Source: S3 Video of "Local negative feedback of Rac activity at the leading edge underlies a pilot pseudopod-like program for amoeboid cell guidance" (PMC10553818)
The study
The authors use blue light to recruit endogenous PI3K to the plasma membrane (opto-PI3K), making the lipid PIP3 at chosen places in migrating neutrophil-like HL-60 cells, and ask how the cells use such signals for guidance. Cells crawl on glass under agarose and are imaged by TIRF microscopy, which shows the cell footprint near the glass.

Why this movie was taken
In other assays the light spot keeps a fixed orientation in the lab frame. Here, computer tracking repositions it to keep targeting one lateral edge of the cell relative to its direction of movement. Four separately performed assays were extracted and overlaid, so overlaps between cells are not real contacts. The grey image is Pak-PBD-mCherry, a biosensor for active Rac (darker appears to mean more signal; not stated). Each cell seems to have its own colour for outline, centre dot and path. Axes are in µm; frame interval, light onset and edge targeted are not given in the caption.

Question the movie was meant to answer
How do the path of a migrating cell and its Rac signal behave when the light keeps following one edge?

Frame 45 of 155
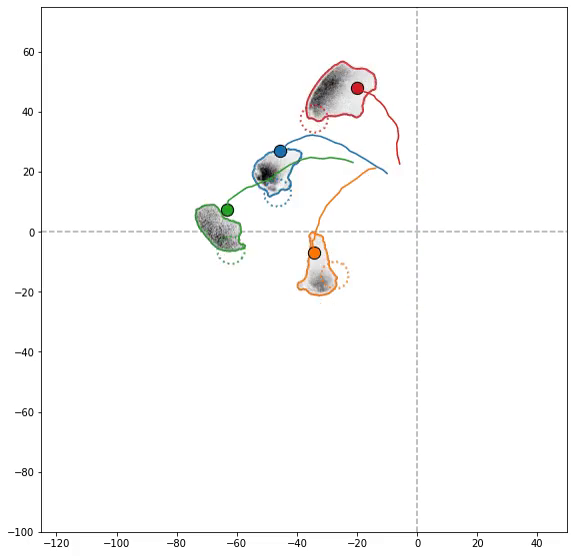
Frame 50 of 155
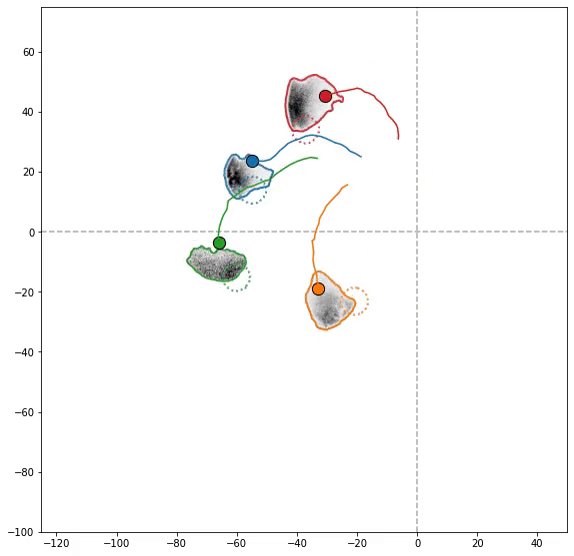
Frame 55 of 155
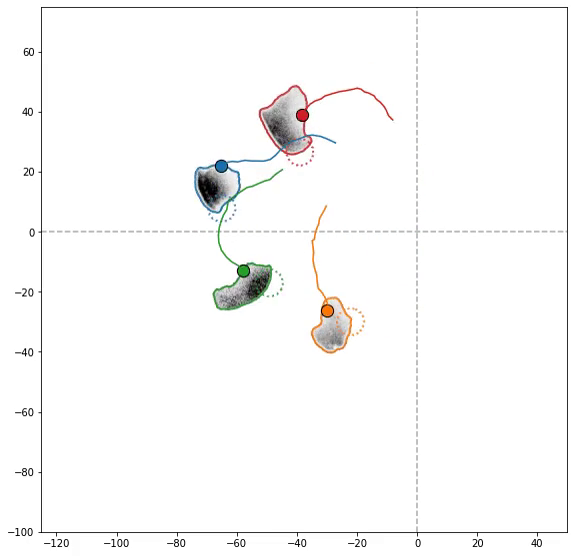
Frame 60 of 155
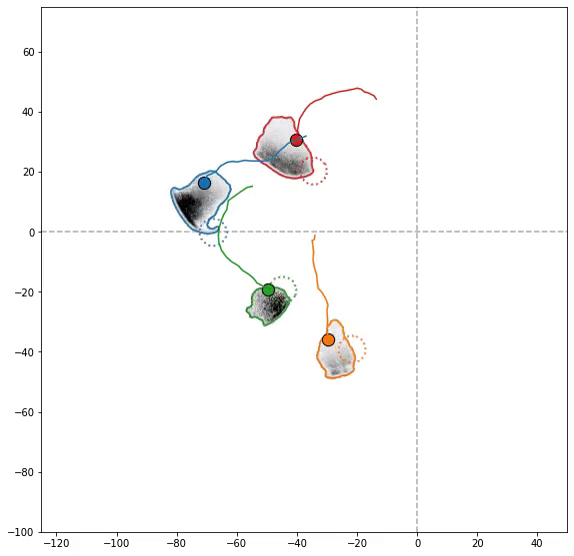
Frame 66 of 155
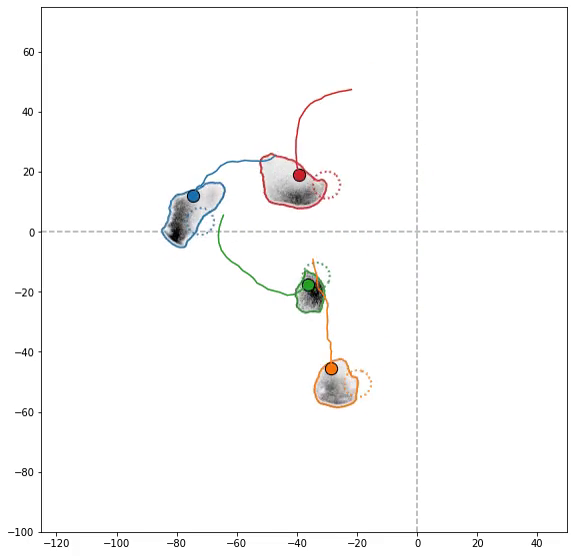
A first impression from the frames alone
Swings away from the light follow a protrusion into the light. Seen: the three clearest wrong-way swings each come during or just after a lobe in the spot. The compact cell has a pale lit lobe at 45-49, then its path swings back to level. The broad-fronted cell has a lit hook at 89, then bends about 40 degrees away by 94-97. The previously straight cell has a lit lobe at 93-94, then dips away by 97. Inference: a failed lit protrusion may leave a brief recoil, through local Rac inhibition, tension that strengthens the other side, or collapse of the lit corner. This is a candidate within-run signature of the local inhibition that companion work infers after a lighting switch. Main alternative: losing a lobe shifts the footprint centre away from the light. Other lit lobes (previously straight cell at 113) were not followed by such a swing.

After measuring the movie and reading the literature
Wrong-way swings overlap lit hooks, no recoil shown
In one movie of four cells steered by light on their left edge, three brief wrong-way swings overlapped a protrusion on the lit side, but only 7 of 29 such hooks were followed by wrong-way turning when they disappeared, so a recoil after a failed protrusion is not shown.

Tests that could not be run come first: no nucleus or front-margin track, right-edge targeting or fixed spot was available, and no other movie gave a usable comparison. The one test the claim makes within this movie, away-turning after hook loss, came out against it.

Four neutrophil-like cells turn left toward a light spot that follows their left edge. The first reader saw three wrong-way swings, each tied to a protrusion into the light, and suggested recoil when it fails.

The swings are real, 3 of 3. The drawn dot is the footprint centroid delayed by one frame with a fixed offset. After correction the compact cell turns away by 35 degrees at frames 43-49, the broad-fronted cell by 51 at 86-92 and the previously straight cell by 28 at 90-95. A hook or lobe is visible in each.

In 2 of 3 the order does not fit. The broad-fronted cell's heading falls from 349 to 284 degrees at 88-91, and its hook is gone only at 92, as its gap fills and the footprint grows. The compact cell swings while its lobe is present. The previously straight cell does turn as its hook is absorbed, which fits the first reader.

Across 29 left-flank hooks, 7 losses were followed by away-turning, with mean excess -0.2 +/- 0.9 degrees per frame. Six of 14 away swings overlap a detected hook, two of them unreliable. A weak negative relation exists while hooks are present (r about -0.2, lags 0 to 2), so the measure does detect the visible cases; without the three chosen episodes it is about -0.13, p 0.07 to 0.13.

Mechanism is untested. Area changes differ between the three swings. Across all frames, turning of the Rac axis is unrelated to hooks, but in the broad-fronted and compact swings the Rac axis also bends away, so part of the turning is real and not a centroid artefact. I favour ordinary front remodelling, with competition between hook and main front as the main biological rival.

Being lit is not independent evidence: in viewed frames the spot jumped onto both large hooks after they had formed.

The passages read use S3 only to show continuous turning, and Fig 5 and S2 Fig do not resolve swings. Most other figures, including S4 and S11, were not opened. The nearest opened paper links HL-60 pseudopods with direction changes. What remains new is a signed overlap in three cells of one movie; recoil is not supported.

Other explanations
1. Recoil after a failed lit protrusion through local Rac inhibition (about 8%). Needs away-turning after loss: came out against (7 of 29; mean excess -0.2 +/- 0.9). For: the paper shows local Rac inhibition, and orange 93-95 turns away as its hook is absorbed. The inhibitor, PIP3 and tension are unmeasured here.
2. Competition or tension: hook and main front coexist while the other flank advances (about 15%). For: the relation is during the hook; red's unlit flank spreads; Rac axes bend in red and blue. Against: p 0.07 to 0.13 once the three chosen episodes are removed; 6 of 29 births followed by away-turning.
3. Targeting geometry (about 10%). In viewed frames the red spot jumped to the hook tip at 88 and the orange spot at 92, after the hook had formed. Tracking that aims at a lateral edge tends to light any left hook. Against: spot position was not measured reliably for blue, orange or green.
4. Chance selection as sole cause (about 7%): three swings chosen from 14, with 29 hooks. Against: lag 0-2 correlation in the full data.

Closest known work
Nearest opened: PMC5614560 (passages), HL-60 pseudopods increase when cells change direction and are short-lived. Same link between protrusion and turning in the same cell line; differs in 3D collagen, no light, no sign relative to a cue.
PMC10553818 (source, passages): local Rac inhibition and steering reversal after a global light switch; no switch occurs here.
PMC12874148 (passages): model of those data, with persistent rotation, reversal and oscillation if PIP3 is too slow.
PMC3310873 (passages): zig-zag turning from pseudopod memory with local and global inhibition, Dictyostelium.
PMC13279283 (passages): local opto-PI3K protrusion activates Rho at the opposite side.
PMC10150694, PMC2668753: abstract openings only, not opened.
Left as new: only the signed, light-side overlap of hook and swing in three cells of one movie, weak beyond those episodes.

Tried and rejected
Two segmentation passes lost or merged frames; outlying areas were dropped, 16 to 46 of 155 frames per cell. Two automatic spot fits worked for red only, so hooks were scored as left-flank hull deficit with the right flank as control. This scores concave flanks, not certified lit protrusions. A strongly smoothed or delayed marker was rejected: lag is one frame. Results outside my reading: left deficit at lag -4 correlates positively (r 0.16, p 0.03) and the right flank at lag -4 negatively (r -0.17, p 0.008) and at lag +6 (r -0.16, p 0.01). Many lags, no correction for multiple testing. In per-cell data green shows almost no relation (r -0.10 to -0.03). S6 and S2 comparisons were too weak to use.

